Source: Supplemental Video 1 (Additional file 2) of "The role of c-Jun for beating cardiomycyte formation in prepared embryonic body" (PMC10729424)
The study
The authors delete the c-Jun gene in mouse embryonic stem cells with CRISPR-Cas9, let knockout and unmodified cells form embryoid bodies (balls of differentiating cells) in hanging drops, and compare how they differentiate, with a focus on heart muscle cells.

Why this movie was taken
It is the wild-type control, to be compared with a movie of a c-Jun knockout embryoid body. It shows one embryoid body made from wild-type cells in a single panel. The image appears to be plain transmitted light, with no fluorescent marker described. The text cites it with the observations on day 6 of hanging-drop culture, but the caption does not state the day. The frame interval, total duration and scale are not given, and there is no clock or scale bar. The blue circle and cross are not explained in the paper; they look like a fixed software overlay and not part of the sample.

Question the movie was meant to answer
What is the outline of a wild-type embryoid body, and does any part of it move on its own during the recording?

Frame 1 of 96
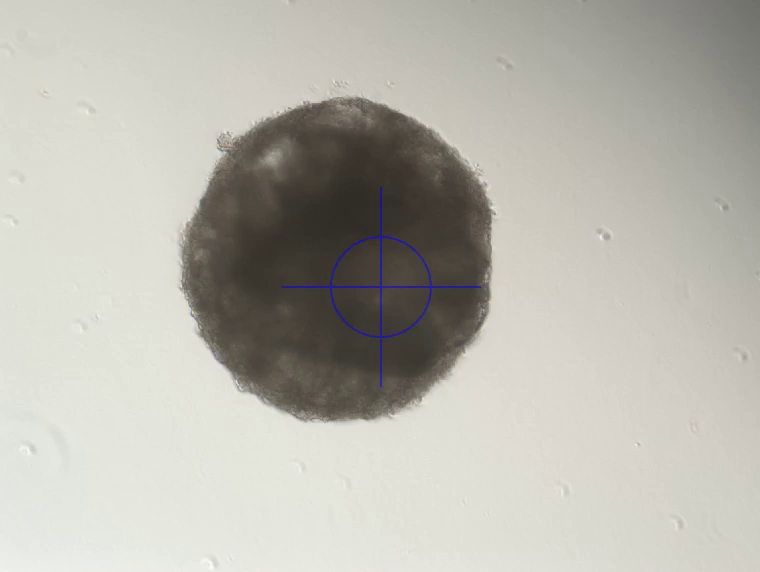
Wild-type mouse embryonic stem cells have stuck together into one compact embryoid body, rounded because cells that adhere strongly to one another, in embryoid bodies mainly through E-cadherin, minimise their exposed surface. The outline is nearly circular, slightly flattened along one side, with a thin, finely bumpy rim where individual surface cells show; in other embryoid bodies this outer layer often becomes primitive endoderm, but nothing here identifies it. The core is dark because many cell layers absorb and scatter the light, and the paler patches are probably thinner or looser tissue, perhaps small cavities. A small clump of rounded cells clings to the edge, probably shed or dying cells, a minor loss from an otherwise intact aggregate.

Inside such bodies, cells leaving pluripotency form the three germ layers, and some mesoderm becomes cardiomyocytes. Once these assemble sarcomeres, cycle calcium and couple through gap junctions, a patch can contract rhythmically without nerves, tugging on its passive neighbours. The study asks whether losing c-Jun, a subunit of the AP-1 transcription factor, alters that path; this body is the unmodified reference. A still frame cannot reveal beating, so contractile cardiomyocytes remain unproven. Repeated local shortening that returns to the same shape would be the evidence, whereas the whole body shifting together would suggest drift.

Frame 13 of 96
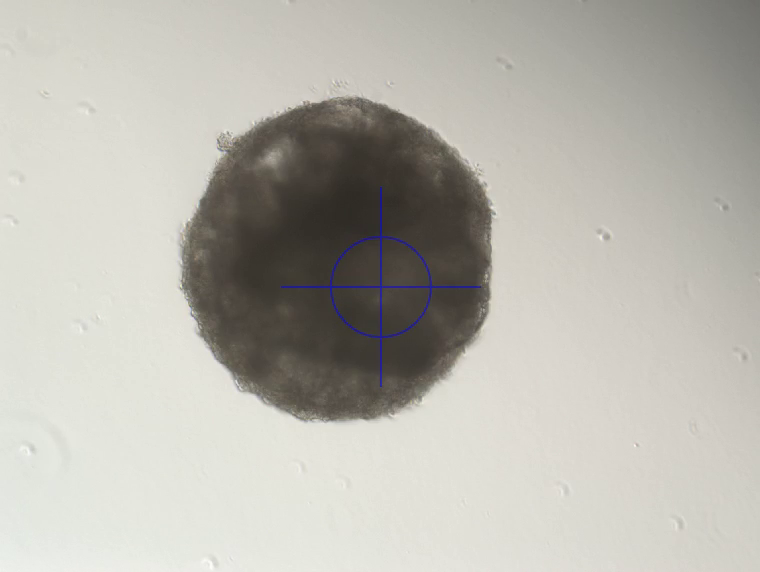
The embryoid body holds its shape over this stretch. Its rim, flattened side and paler patches keep their places, and the small clump of cells stays attached at the edge, so I see no local shortening and recovery and no drift of the whole body. Faint differences in shading inside the core are too small and inconsistent to count as tissue movement.

This stillness fits a cohesive aggregate in which adhesion and cortical tension balance, while division and differentiation probably proceed too slowly to show here. It does not rule out cardiomyocytes. Their precursors may not yet have working sarcomeres or calcium cycling, a beating patch may be pausing between contractions, or weak twitches deep in the tissue may be absorbed by passive neighbours and hidden by the opaque core. Because the frame interval is unknown, a quiet stretch cannot be converted into a beat rate, and spontaneous contraction remains undemonstrated.

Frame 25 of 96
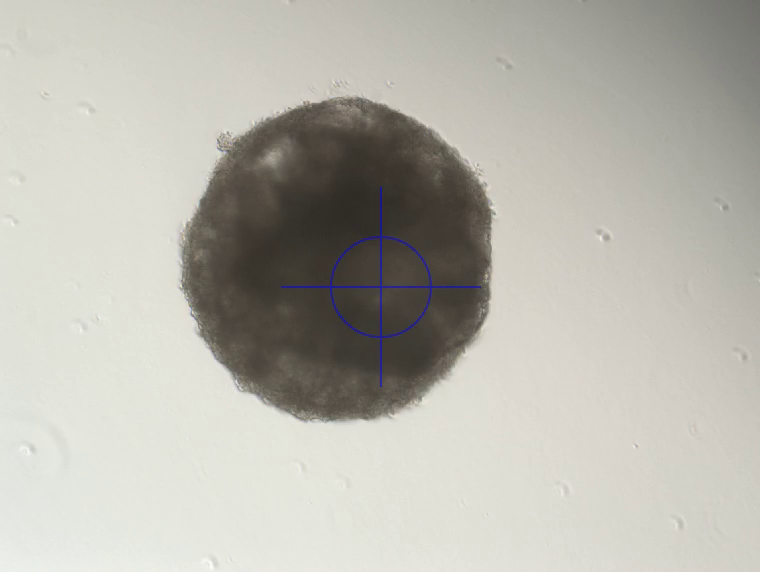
The embryoid body again does not visibly change: its rim, the flattened side, the paler patches and the attached clump of cells keep their places through frame 25, with no shortening and recovery. The medium is not completely still, because several fine specks well away from the body have crept by about 1% of its diameter since the start. The fluid therefore circulates slowly, or the specks diffuse, while the much larger body stays where it is.

This second quiet stretch makes strong, frequent contraction near the visible surface less likely, since coupled cardiomyocytes there should tug the rim or shift the paler patches between frames. How much less likely depends on the unknown frame interval: if the recording is fast, all of this could fall within one pause between beats. Weak or deep contractions also remain possible. The tissue may simply be at a stage before working sarcomeres and calcium cycling, but its outline cannot tell immature precursors from resting cardiomyocytes.

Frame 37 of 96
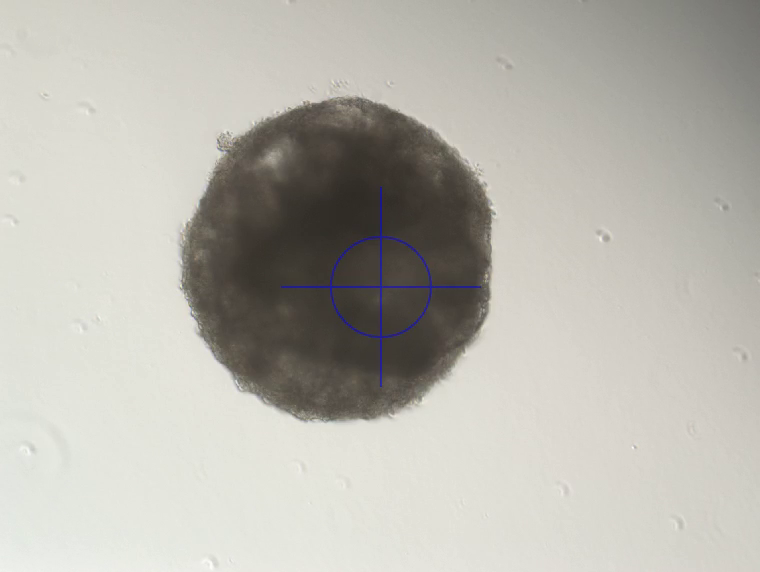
The embryoid body again shows no spontaneous movement: between frames 25 and 37 its rim, flattened side, paler patches and attached cell clump keep their places, and no region shortens and recovers. The largest differences between frames lie in the medium beside the body rather than in its tissue, and they are too slight to suggest that the aggregate is pulling on its surroundings.

This third quiet stretch further weakens the case for frequent, strong beating near the surface, but the unknown frame interval still leaves room for a long pause between beats, and weak or deep contraction would stay hidden. For the comparison with the c-Jun knockout, the wild-type body so far supplies a reference for outline and cohesion, not for beating. A motionless outline also cannot say whether cardiac mesoderm has formed, because commitment to that fate precedes contraction; cardiac markers or calcium imaging would be needed.

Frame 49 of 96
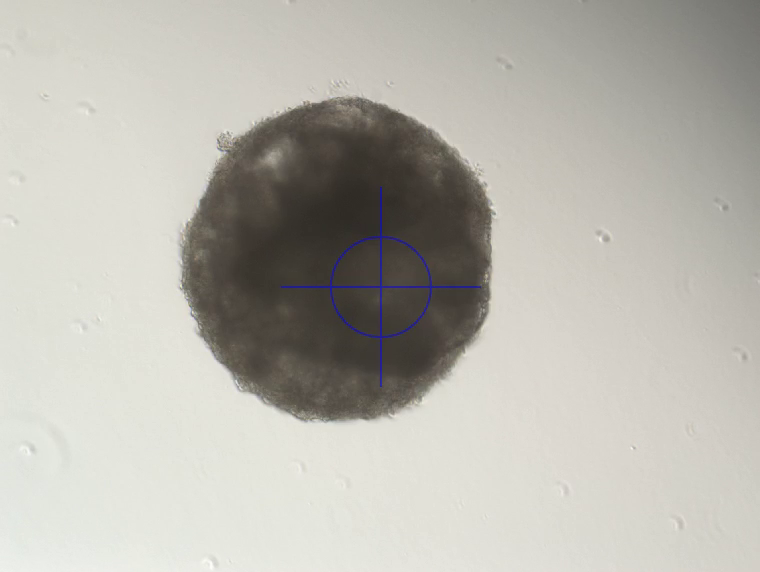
The embryoid body remains mechanically quiet through about the midpoint of the recording. Its rim, flattened side, paler patches and attached cell clump all keep their places between frames 37 and 49, with no local shortening and recovery. The surface also shows no bulging, new shedding or loosening of cells, so adhesion is still holding the aggregate together.

If this is day 6, as the citing text suggests, the stillness would not be abnormal: some other mouse hanging-drop protocols attach the bodies to a dish and start counting beating ones only around day 8 [PMC4399227, PMC4514823]. Day 6 is not too early in this study, however, because a companion body made from c-Jun knockout cells, labelled day 6, already moves rhythmically. Immaturity is therefore a possible reason for the stillness here but not a sufficient one. This body might also contain few cardiomyocytes, or cardiomyocytes whose sarcomeres and coupling cannot yet move the tissue around them. A very weak twitch could still escape notice.

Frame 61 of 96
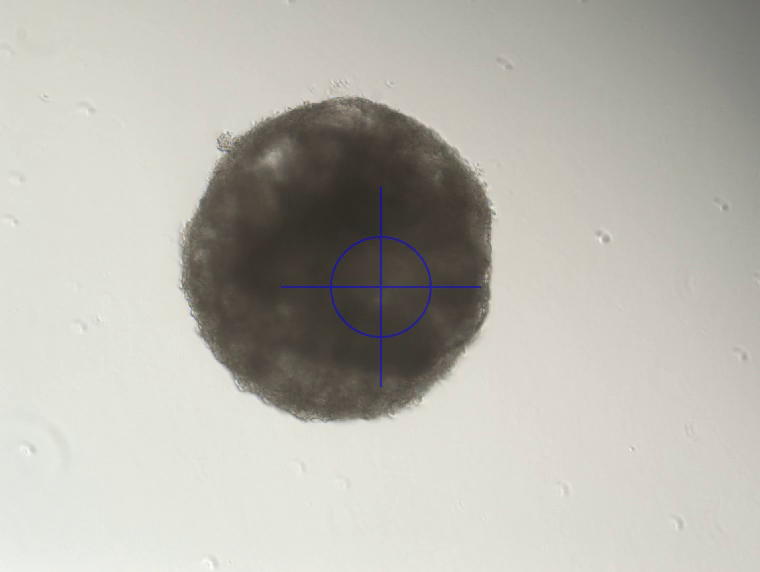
The embryoid body stays mechanically quiet from frame 49 to 61: its rim, flattened side and paler patches hold their places, the cell clump remains attached, and no region shortens and recovers. The cells are therefore producing no net force large enough to deform the visible tissue, although their actomyosin cortex probably keeps the surface under steady tension. Balanced tension of that kind holds shape, whereas a heartbeat-like twitch needs a calcium rise that activates many coupled sarcomeres together.

This fifth quiet stretch does not separate absent cardiomyocytes from immature, resting or deeply buried ones, but the companion movies give it a scale. In the c-Jun knockout body a bulge beats about every 10 frames, and bodies containing knockout cells repeat their movement every 10 to 17 frames. If all were filmed at the same rate, this wild-type body has already been still for several such cycles. It also lacks the bulge that beats in the knockout. The contrast in this pair therefore does not suggest that losing c-Jun blocks beating; it runs the other way, although one body of each genotype cannot establish that.

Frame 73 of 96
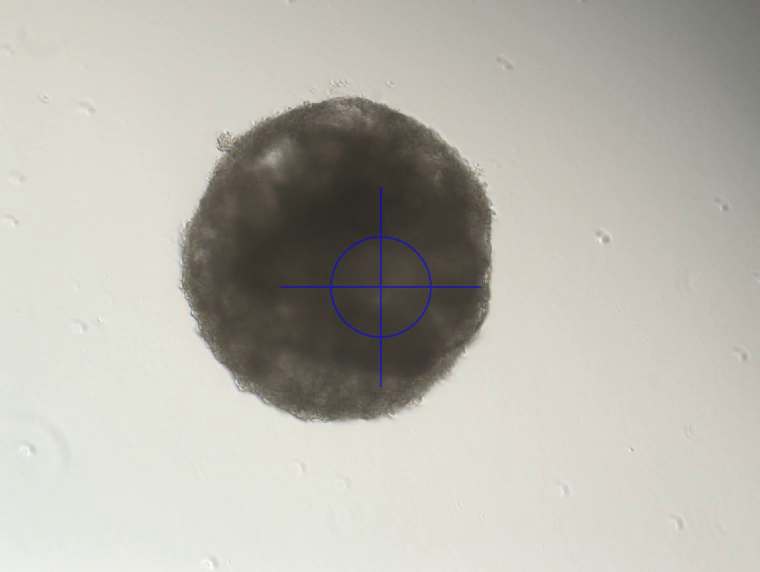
The embryoid body stays mechanically quiet from frame 61 to 73: its rim, paler patches and attached cell clump hold their places, and no patch shortens and recovers. The slight differences lie in the medium beside the body, so they give no evidence of cardiomyocyte contraction.

The flattened side also persists. In other cell aggregates, surface tension smooths such irregularities over hours as cells exchange neighbours, so either this recording is probably short compared with that rearrangement, or tight packing and extracellular matrix are making the tissue behave like a solid. If it is short, visible growth, division or differentiation would not be expected either, and only a fast process such as beating could have shown up. None has so far, though weak, deep or infrequent contractions remain possible.

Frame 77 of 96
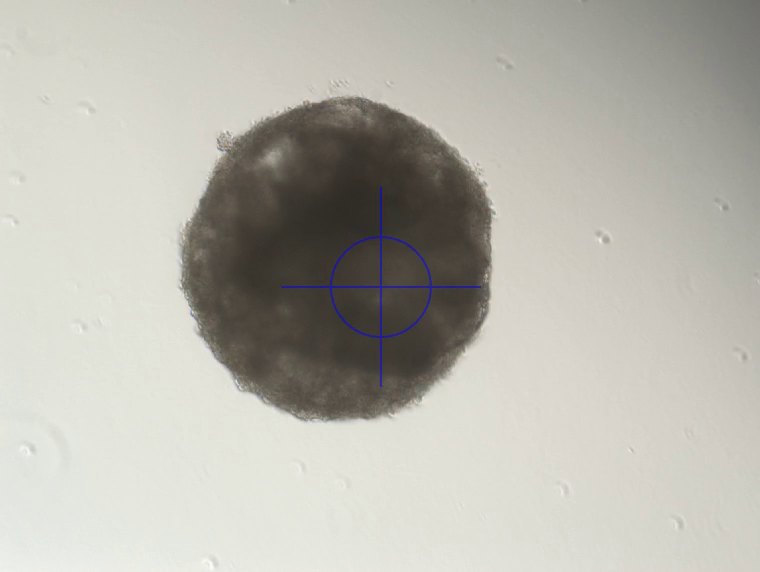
The embryoid body keeps its shape from frame 73 to 77, but it is no longer perfectly still. At frames 76 and 77 the whole body slips very slightly along the line of its flattened side, toward the end that carries the attached clump, by about 0.1% of its diameter. Opposite sides of the rim, the clump and the paler patches move together, so no patch shortens or bulges.

A beating patch of cardiomyocytes would pull local tissue toward itself and stretch its passive neighbours. A shift shared by all the tissue means instead that something moves the body as one piece, most simply a disturbance of the drop, dish or stage, though a strong hidden beat can also rock a loose aggregate. The shape itself remains quiet, which cannot tell absent cardiomyocytes from immature or resting ones.

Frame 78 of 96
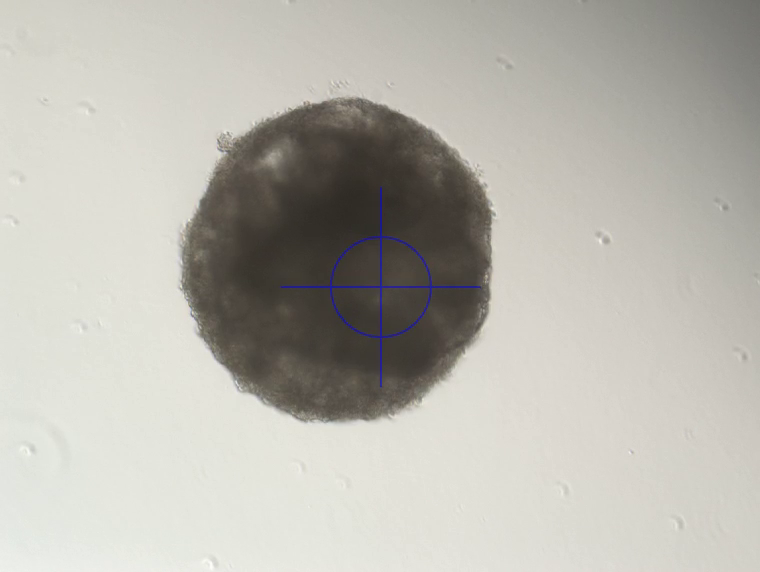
The embryoid body jerks as one piece between frames 77 and 78, away from the end that carries the clump, by about 0.3% of its diameter and with a trace of rotation. The rim on both sides, the attached clump and the paler patches all travel together, and the body neither shrinks nor elongates. Fine specks floating in the medium move the same way, several of them farther than the body.

That pattern does not fit a cardiomyocyte beat. A coupled patch caught partway through a beat should displace nearby tissue most and distant tissue least, and any flow it stirred should fade with distance. Here specks far from the body are carried at least as strongly as the tissue, so the medium itself is probably swaying and taking the loosely held body with it. The step gives no evidence of contraction, and resting, immature or deeply buried cardiomyocytes remain possible.

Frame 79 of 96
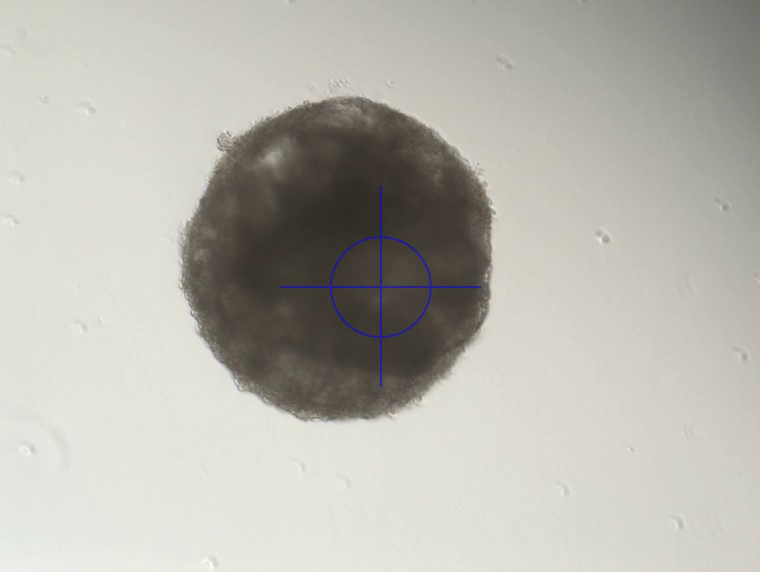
The embryoid body swings back from frame 78 to 79, toward the clump-bearing end, by slightly more than it had just moved the other way. Opposite sides of the rim shift by nearly the same amount, and the clump and paler patches keep their spacing, so the tissue is carried and does not shorten. The floating specks reverse with it.

An immediate reversal of a whole-body shift is what swaying fluid or a knocked dish would produce. Relaxation is often slower than shortening in immature cardiomyocytes studied elsewhere, because their sarcoplasmic reticulum clears calcium less efficiently, and the beating companion bodies in this study take several frames to return. Neither a fast local pull nor a slow local recovery appears here. Weak or deep contraction could still be hidden beneath the sway.

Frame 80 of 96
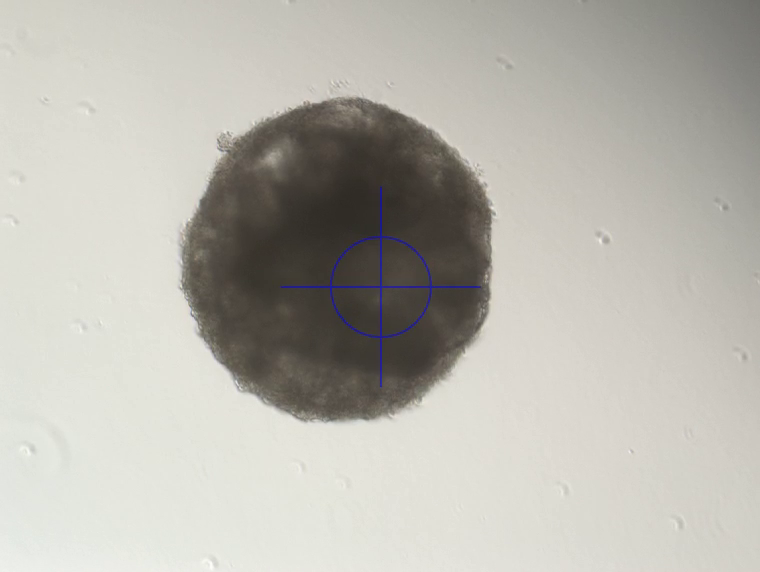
The embryoid body moves again as one piece from frame 79 to 80, back away from the clump-bearing end by about 0.2% of its diameter. The attached cell clump, the brightest pale patch and the flattened side keep the same spacing, so no part of the tissue shortens or recovers.

The tissue stays mechanically coherent while it is shaken: adhesion and cortical tension keep core, rim and clump moving together. If cardiomyocytes are present, either none was contracting when these frames were taken, or their force was too small or too deep to deform the visible surface. Electrical or calcium activity without shortening would also be invisible in transmitted light; in mouse embryos calcium oscillations begin in the cardiac crescent before overt beating [PMC5059139]. The absence of contraction therefore does not say whether cells have entered the cardiac lineage.

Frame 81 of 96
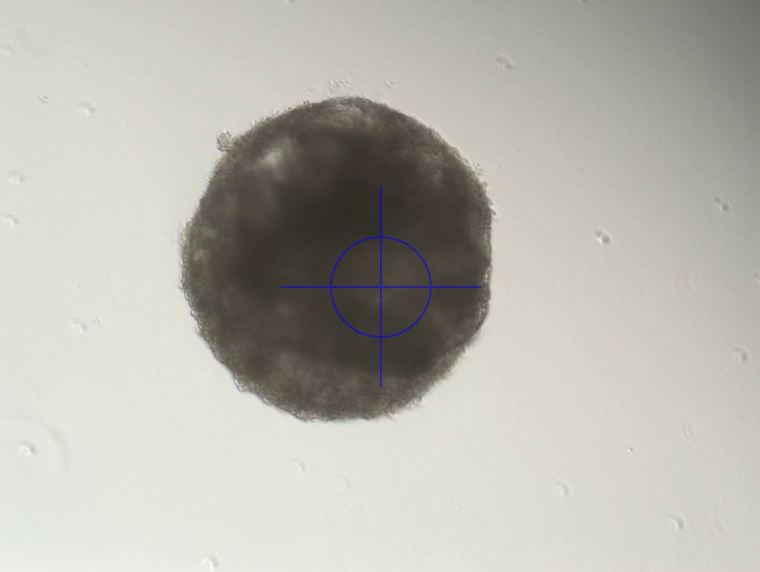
The embryoid body swings toward its clump-bearing end from frame 80 to 81, by a little over 0.1% of its diameter, a smaller step than the one before. Its surface cells, the brightest pale patch and the attached clump keep their positions relative to one another, and no region shortens or relaxes.

The swings have shrunk over the last steps while reversing each time, as an outside jolt dying away would do. A heartbeat-like cycle would repeat at similar strength. The small surface cells remain seated in the rim, with no new blebbing or detachment, so adhesion is strong enough to hold the outer layer through the shaking. Resting, immature or deeply buried cardiomyocytes all remain possible.

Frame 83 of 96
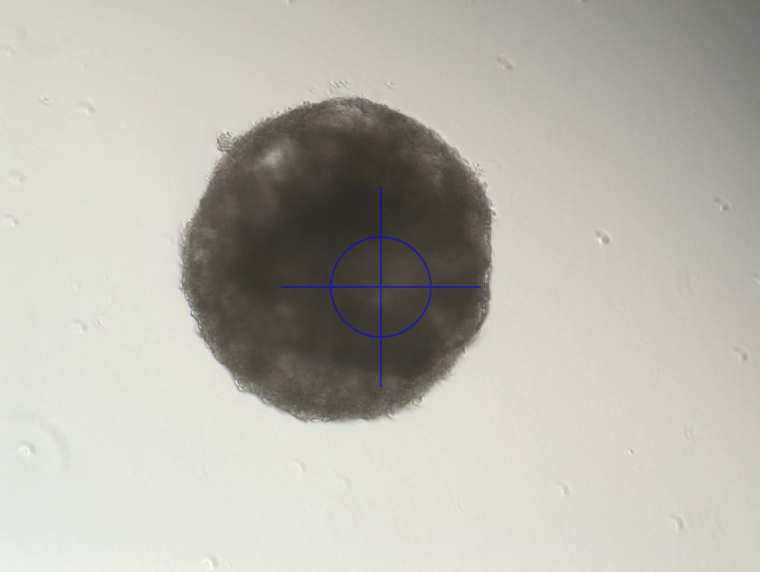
The embryoid body keeps its shape from frame 81 to 83 while shifting once more as one piece, away from the clump-bearing end, by less than 0.2% of its diameter. The brightest pale patch, the attached cell clump and the flattened side keep their spacing in all three frames, and neither the rim nor the tissue just inside it shortens and recovers.

The dark core also keeps its extent. Besides the thickness of the tissue, dying cells could contribute to that darkness, because in other large aggregates oxygen and nutrients reach the centre poorly, but transmitted light cannot test this here. Living cardiomyocytes, if present, could lie in the better-supplied outer tissue, where a strong beat should be easiest to see. None appears at these moments, which leaves weak, resting or immature cardiomyocytes possible.

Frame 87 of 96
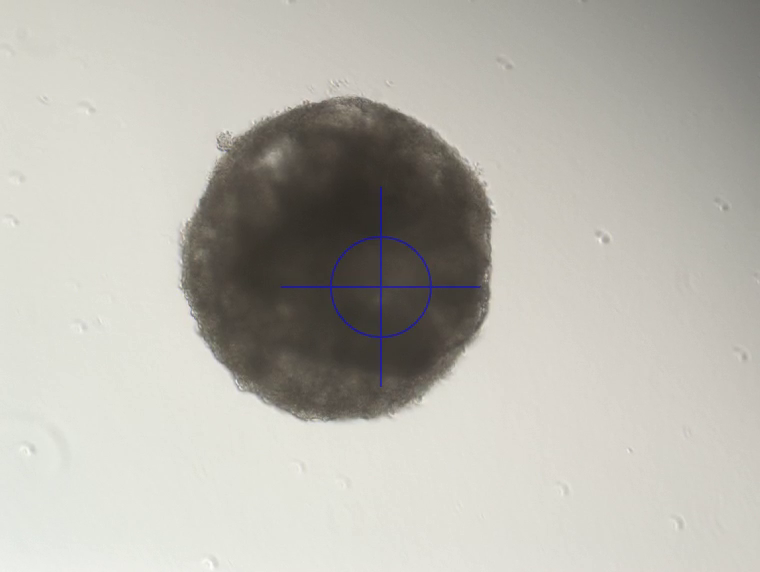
The embryoid body rests almost in place from frame 83 to 86, then jerks as one piece toward its clump-bearing end at frame 87, by about 0.2% of its diameter. The brightest pale patch, the attached clump and the small cells along the rim keep their spacing throughout, and floating specks jump the same way, several of them farther than the tissue.

A pause followed by a sudden shift could be mistaken for a beat, but nothing shortens and no part of the rim leads. The swings so far follow no steady rhythm, whereas the beating companion bodies repeat about every 10 to 17 frames. If this movie was filmed at a similar rate, sustained beating strong enough to deform the visible tissue would have been caught at several phases by now, so it is unlikely. A renewed disturbance of the medium is the simpler explanation, and quiescent, immature or deeply buried cardiomyocytes remain possible.

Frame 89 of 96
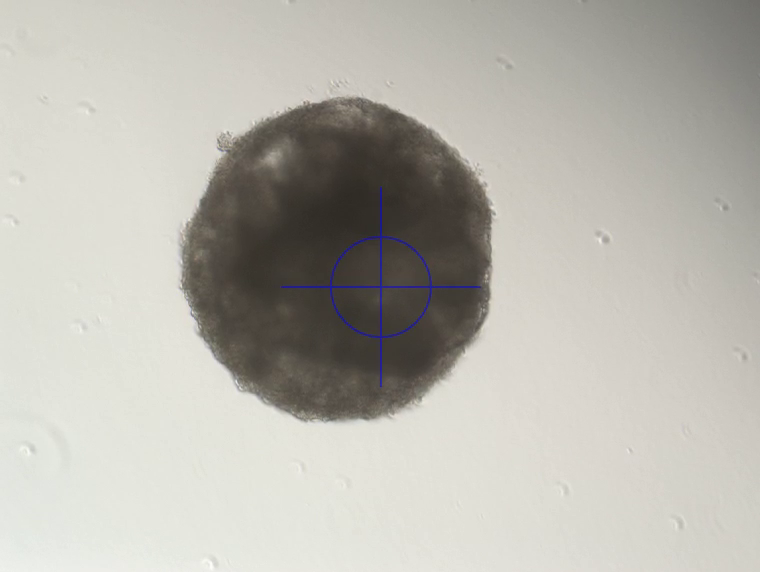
The embryoid body keeps its shape from frame 87 to 89. It stays in its displaced position at frame 88 and swings back as one piece at frame 89. The brightest pale patch, the small surface cells and the attached cell clump keep their spacing, and no stretch of rim draws inward and recovers relative to the rest.

The clump is a useful passive reporter here. Loosely held cells at the rim should be carried relative to the body if cardiomyocytes beneath them pulled on the surface, yet the clump travels in register with all the tissue. This argues only against a strong twitch near that part of the rim at these moments. Elsewhere, weak or deep activity could be damped by the surrounding non-contracting cells, so the stillness of the shape does not show whether cardiomyocytes are present.

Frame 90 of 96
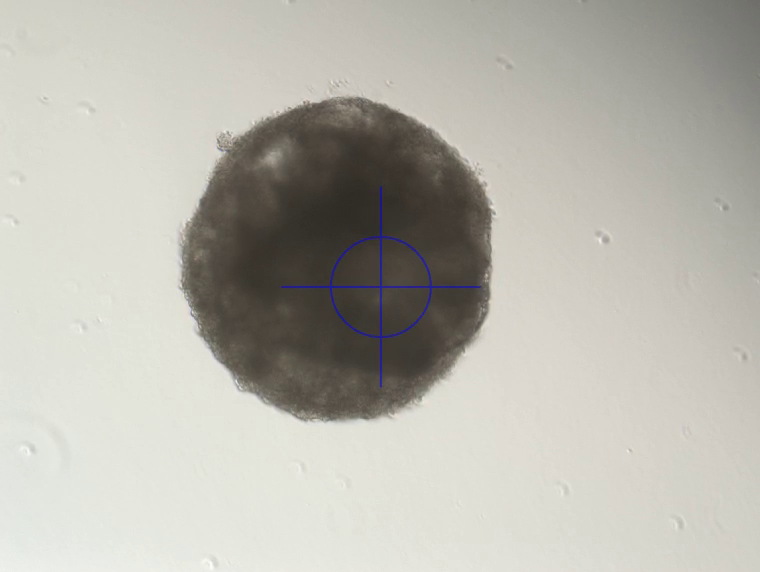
The embryoid body shifts slightly toward its clump-bearing end from frame 89 to 90, by about 0.1% of its diameter, and again moves as one piece. The brightest pale patch, the attached clump and the flattened side keep their spacing, and the surface cells stay seated in the rim.

Such small whole-body steps limit what can be read from the tissue, because a contraction of similar size would be hard to pick out by eye. Early cardiomyocytes in other embryoid bodies have few, poorly aligned myofibrils, so cells pulling in different directions can largely cancel one another. The step therefore argues only against a coordinated twitch large enough to deform the visible tissue, and does not show whether cardiac cells have formed.

